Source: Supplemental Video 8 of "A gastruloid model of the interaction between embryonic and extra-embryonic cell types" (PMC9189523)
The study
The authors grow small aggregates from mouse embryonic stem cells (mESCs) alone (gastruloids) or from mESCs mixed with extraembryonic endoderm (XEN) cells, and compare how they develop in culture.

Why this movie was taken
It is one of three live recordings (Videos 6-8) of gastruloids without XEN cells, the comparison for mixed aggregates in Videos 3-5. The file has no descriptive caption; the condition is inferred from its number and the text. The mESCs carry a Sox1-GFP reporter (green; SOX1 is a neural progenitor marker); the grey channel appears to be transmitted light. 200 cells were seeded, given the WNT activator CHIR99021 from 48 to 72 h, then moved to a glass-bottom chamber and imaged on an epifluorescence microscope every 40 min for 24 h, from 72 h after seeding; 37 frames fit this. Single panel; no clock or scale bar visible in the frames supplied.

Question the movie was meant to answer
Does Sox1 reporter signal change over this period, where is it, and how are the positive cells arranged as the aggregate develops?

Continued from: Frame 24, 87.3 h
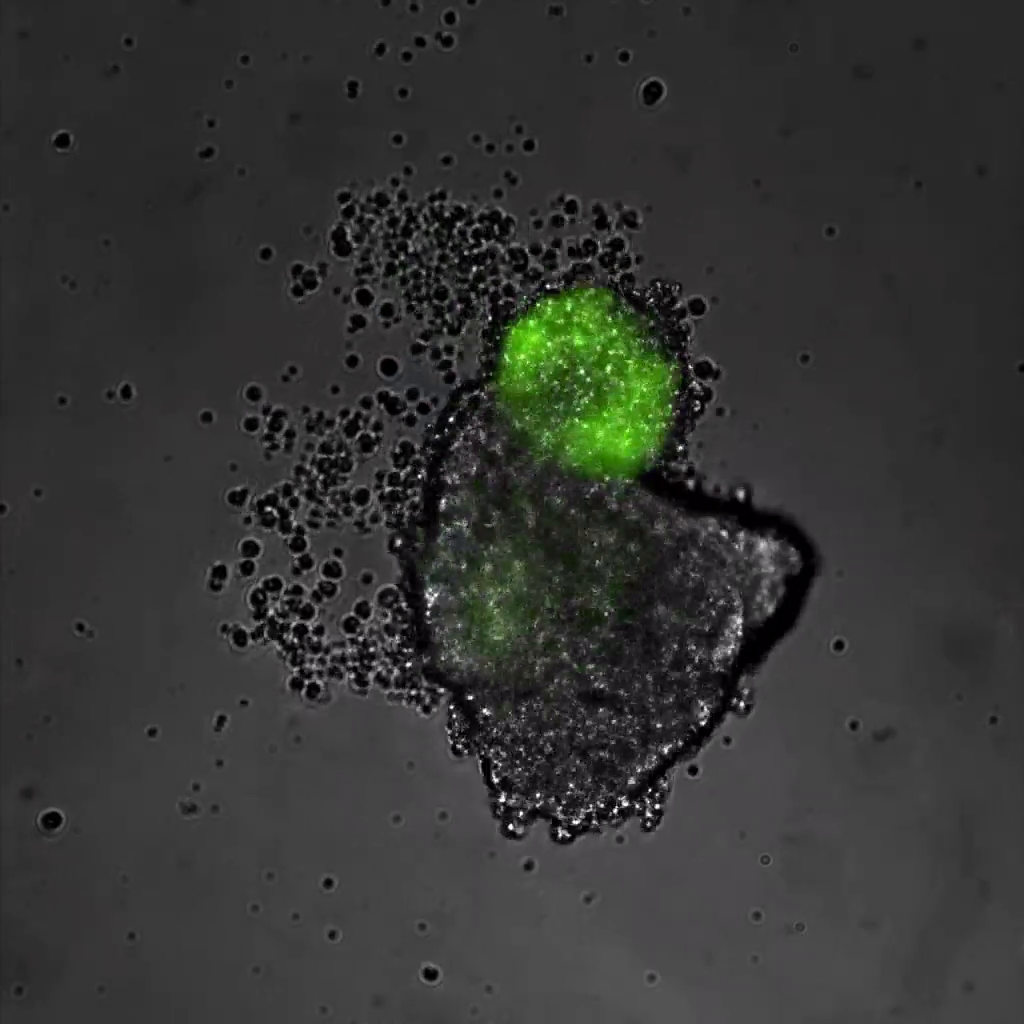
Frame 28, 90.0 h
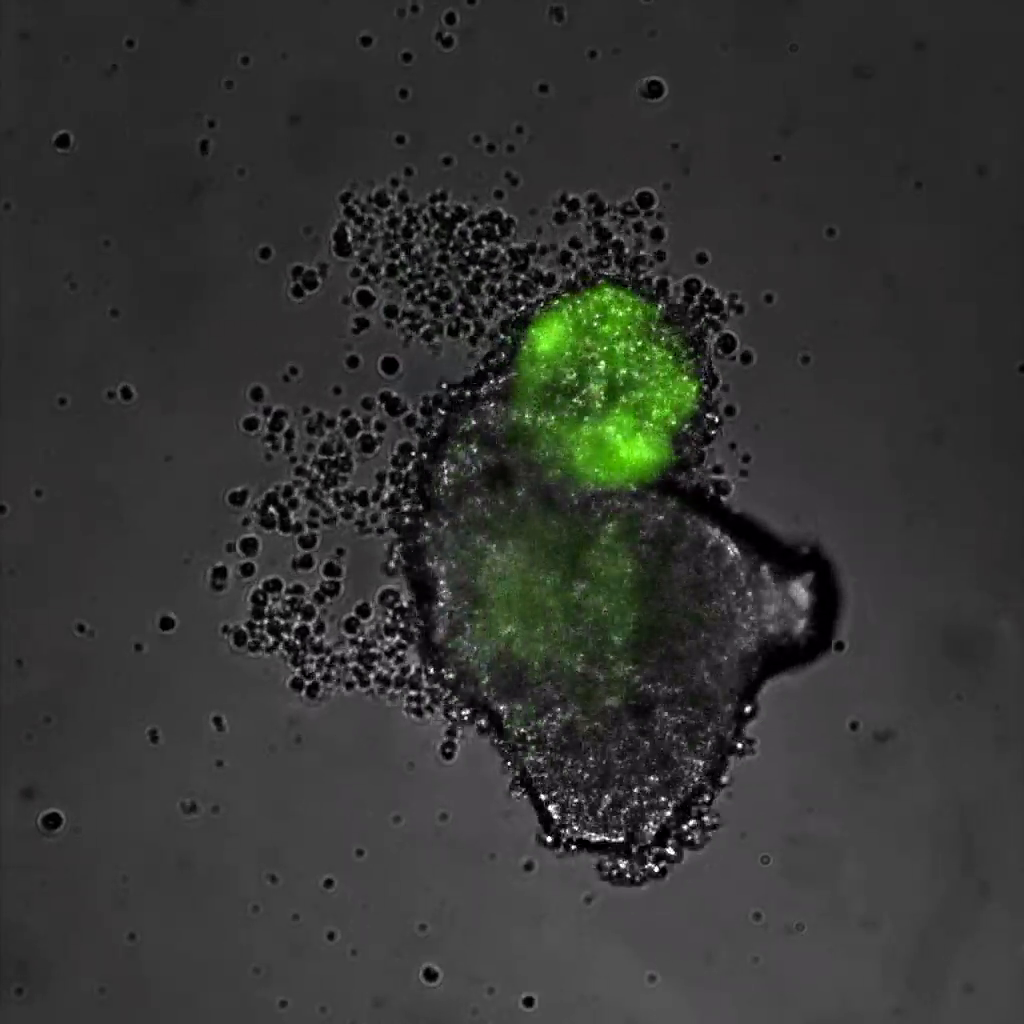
The body's second Sox1-positive group is consolidating into a broad interior domain, roughly tripling in area since 87.3 h. Its reporter first strengthens near the flank opposite the notch, spans the middle of the body by 88.7 h, and evens out by 90.0 h. A dim band still separates it from the lobe, so local Sox1 activation looks more likely than neural cells migrating out of the lobe, though a deep group turning into focus remains possible. Its straight edges may be compression, not tissue boundaries.

The body extends two reporter-poor protrusions. The shoulder narrows from a wedge into a blunt knob on a neck, while the far end tapers and lengthens modestly. Both grow steadily over several frames, which favours directed outgrowth over rolling alone. In other gastruloids, Brachyury marks the extending end (PMC5702072), and on laminin several Brachyury-positive poles can form and extend separately (PMC13752376); here the protruding cells' identity is unknown.

The lobe enlarges by about another tenth. Within it, reporter concentrates beside the notch and in a smaller outer patch around the persistent dim centre, probably through cell repacking. Rounded cells increasingly roughen the adjoining flank, so shedding continues.

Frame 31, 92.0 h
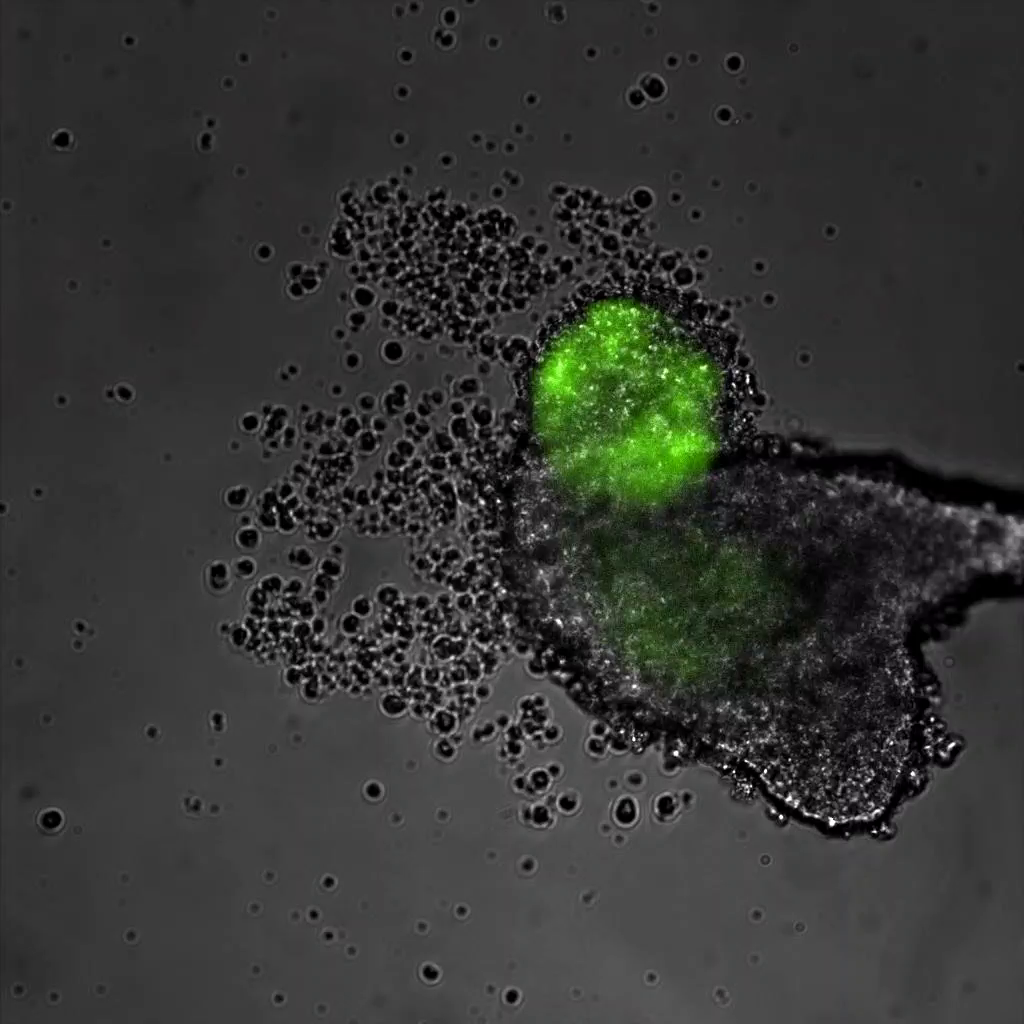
The reporter-negative body is now driving one of its two protrusions out as a true elongation. From 90.0 to 91.3 h the knob at the shoulder lengthens into a tapered arm, its tip moving about a third farther from the lobe while the lobe itself hardly shifts, and by 92.0 h it extends beyond the field. Cells probably intercalate or migrate into the arm. In gastruloids plated on laminin, such projections extend by collective migration (PMC13752376), but whether these cells grip the glass is unknown. The other protrusion changes little, so outgrowth has become one-sided.

Between 91.3 and 92.0 h the body abruptly swings toward the notched flank, pivoting near the lobe. Both protrusions turn together, suggesting a mechanical turn, perhaps after an attachment gave way, rather than growth. Rounded shed cells are left along the vacated flank.

The inner Sox1-positive group turns with the body, so it belongs to that tissue. It looks dimmer and more rounded, probably because its depth changed. The arm stays free of clear reporter, so extension and neural identity remain in separate regions.

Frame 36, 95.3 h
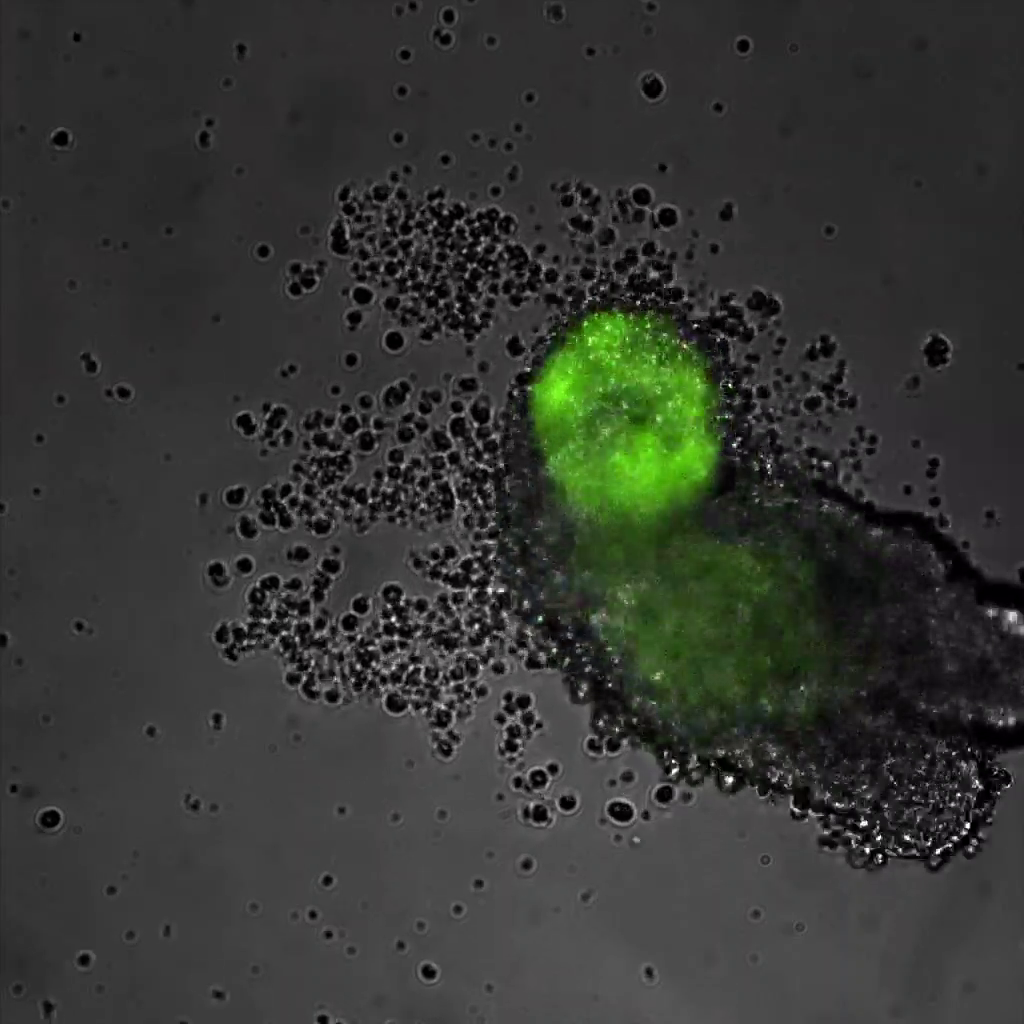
The body swings back, showing that its earlier turn was reversible. It rotates further toward the notched flank until 93.3 h, then returns abruptly by 94.0 h and drifts slowly afterward, while the Sox1-positive lobe stays almost fixed as a pivot. Recoil or changing grip of the extended arm could drive this, so I would no longer favour a simple loss of attachment. The swing strands rounded cells beside the notch, where few lay before.

The inner Sox1-positive group stays dim during the swing and recovers on return, so its pose or depth affects its signal. Yet by 95.3 h it is about 40% brighter, and broader, than at 92.0 h in a roughly similar pose, and the dim band toward the lobe partly fills. Continued Sox1 activation is probable, though altered tilt remains possible. The lobe brightens too, by about a tenth, and enlarges by nearly a fifth, so neural tissue is expanding at both sites, most strongly inside the body.

The far protrusion becomes a rough, beaded stub lying against the arm, suggesting loosening or dying surface cells. The arm remains reporter-poor, but its tip is out of view, so further elongation cannot be judged.

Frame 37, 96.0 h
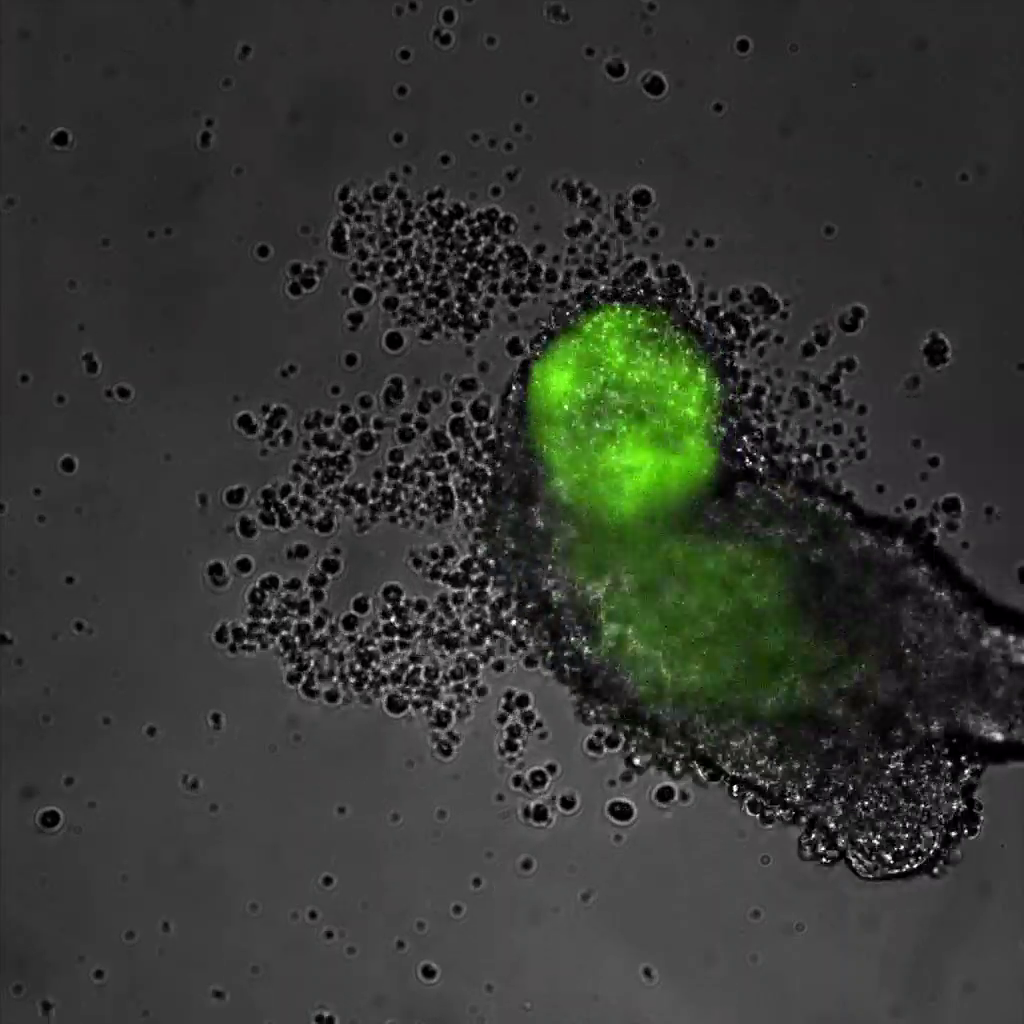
The inner Sox1-positive group brightens by about a fifth to a quarter in this last interval, while the lobe gains less than a tenth and the visible arm stays without reporter. Its outline barely moves, so the rise is unlikely to come only from turning, and probably continues Sox1 activation in the body, although a focus change could contribute. Its signal still stops short of the arm and stub, and it grades into the lobe on the flank opposite the notch. The lobe's dim centre becomes less distinct, again favouring a changeable packing or viewing effect over a stable lumen.

The arm and stub continue their slow return swing away from the notched flank, while the lobe hardly moves. The arm's sides keep their shape as they shift, so this is mostly rotation about the lobe. The tip is still out of view, leaving further elongation untested.

Over the day, the Sox1 domain went from one polar lobe to a lobe about twice its starting area plus a dimmer interior group, probably by expansion of the first neural cells and new activation in the body, while the reporter-poor tissue elongated. Without XEN cells, the neural cells formed compact masses; widefield images cannot show whether they are epithelial.

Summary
Mouse embryonic stem cells in a gastruloid divide into lineages without extraembryonic tissue. In other gastruloid work, polarity and neural-like cells appear before the WNT pulse (PMC11607688), which then favours elongation (PMC5702072). Here the aggregate is already polarised at 72.0 h, with Sox1-positive cells in one lobe and no evident reporter in the larger body. The lobe fades to about 70% of its starting mean by 78.0 h, then brightens and grows, about doubling its projected area by 95-96 h. Until about 83 h its cells rearrange between cup, cap and temporary clusters. Many rounded, probably dying cells without obvious GFP are shed, in growing numbers from about 75 h. From 84.0 h a faint second Sox1 signal appears inside the body; it broadens by 90.0 h and is still strengthening at 96.0 h. Meanwhile the body forms two reporter-poor protrusions. One extends into an arm between 90.0 and 91.3 h and leaves the field by 92.0 h; the other becomes a beaded stub. From about 91.3 h the body swings around the lobe and partly returns. Probably, the first neural cells expand, new neural identity arises in the body's interior, and reporter-poor tissue drives the outgrowth.

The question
The movie answers partly. The Sox1 reporter changes in amount and place. Total signal falls by about a third between 72.0 and 78.0 h, then climbs to about three times its starting level by 96.0 h. One polar lobe becomes a larger lobe plus a faint body patch at 85.3 h, a broader domain at 90.0 h, and a bright lobe grading into a dimmer interior domain at 96.0 h. The arm and stub show no clear reporter. Positive cells form compact masses, with only a changeable dim centre in the lobe. New Sox1 activation in the body is likely, but a deeper group coming into focus is not excluded, and stable GFP hides any recent loss of expression.

The two sister gastruloids also start with one Sox1 pole and extend their reporter-poor bodies away from it. One later grows a positive tongue from the pole into the body, the other shows no clear interior group, so the second group is not a fixed feature. Two of the recordings taken as mixed aggregates (Videos 4 and 5) show positive cells within the tissue at the start and broad domains crossed by dark slits at the end, a pattern not seen here. This fits a different neural arrangement with XEN cells, but so few aggregates and widefield images cannot establish epithelium, lumen or the effect of XEN cells.

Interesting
First, the second Sox1 group appears inside the body about 12 h after CHIR removal, with a dim band between it and the lobe. Stem-cell-derived neuromesodermal progenitors turn on Sox1 when WNT activation ends (PMC4144800), so local induction from such bipotent cells could explain it better than spread from the lobe. I am moderately confident; light-sheet imaging with photoconverted lobe cells and Sox1, Sox2 and Brachyury staining would test it.

Second, the arm grows from the shoulder beside the notch, off the lobe-body axis, while a rival protrusion stalls; the sister gastruloids form only one axis. On laminin, gastruloids make several projections (PMC13752376), so contact with the glass may have split the outgrowth here, or competing sites may have failed to merge. The one-sided outgrowth is clear but its cause is not; Brachyury imaging, cell tracking and non-adhesive chambers would help.

Third, the aggregate sheds many rounded cells without obvious GFP, as do both sister gastruloids. This may be selective loss of poorly integrated cells, or stress from transfer and imaging. Shedding is certain, selectivity uncertain; caspase and viability dyes, with unimaged and untransferred controls, would separate these.

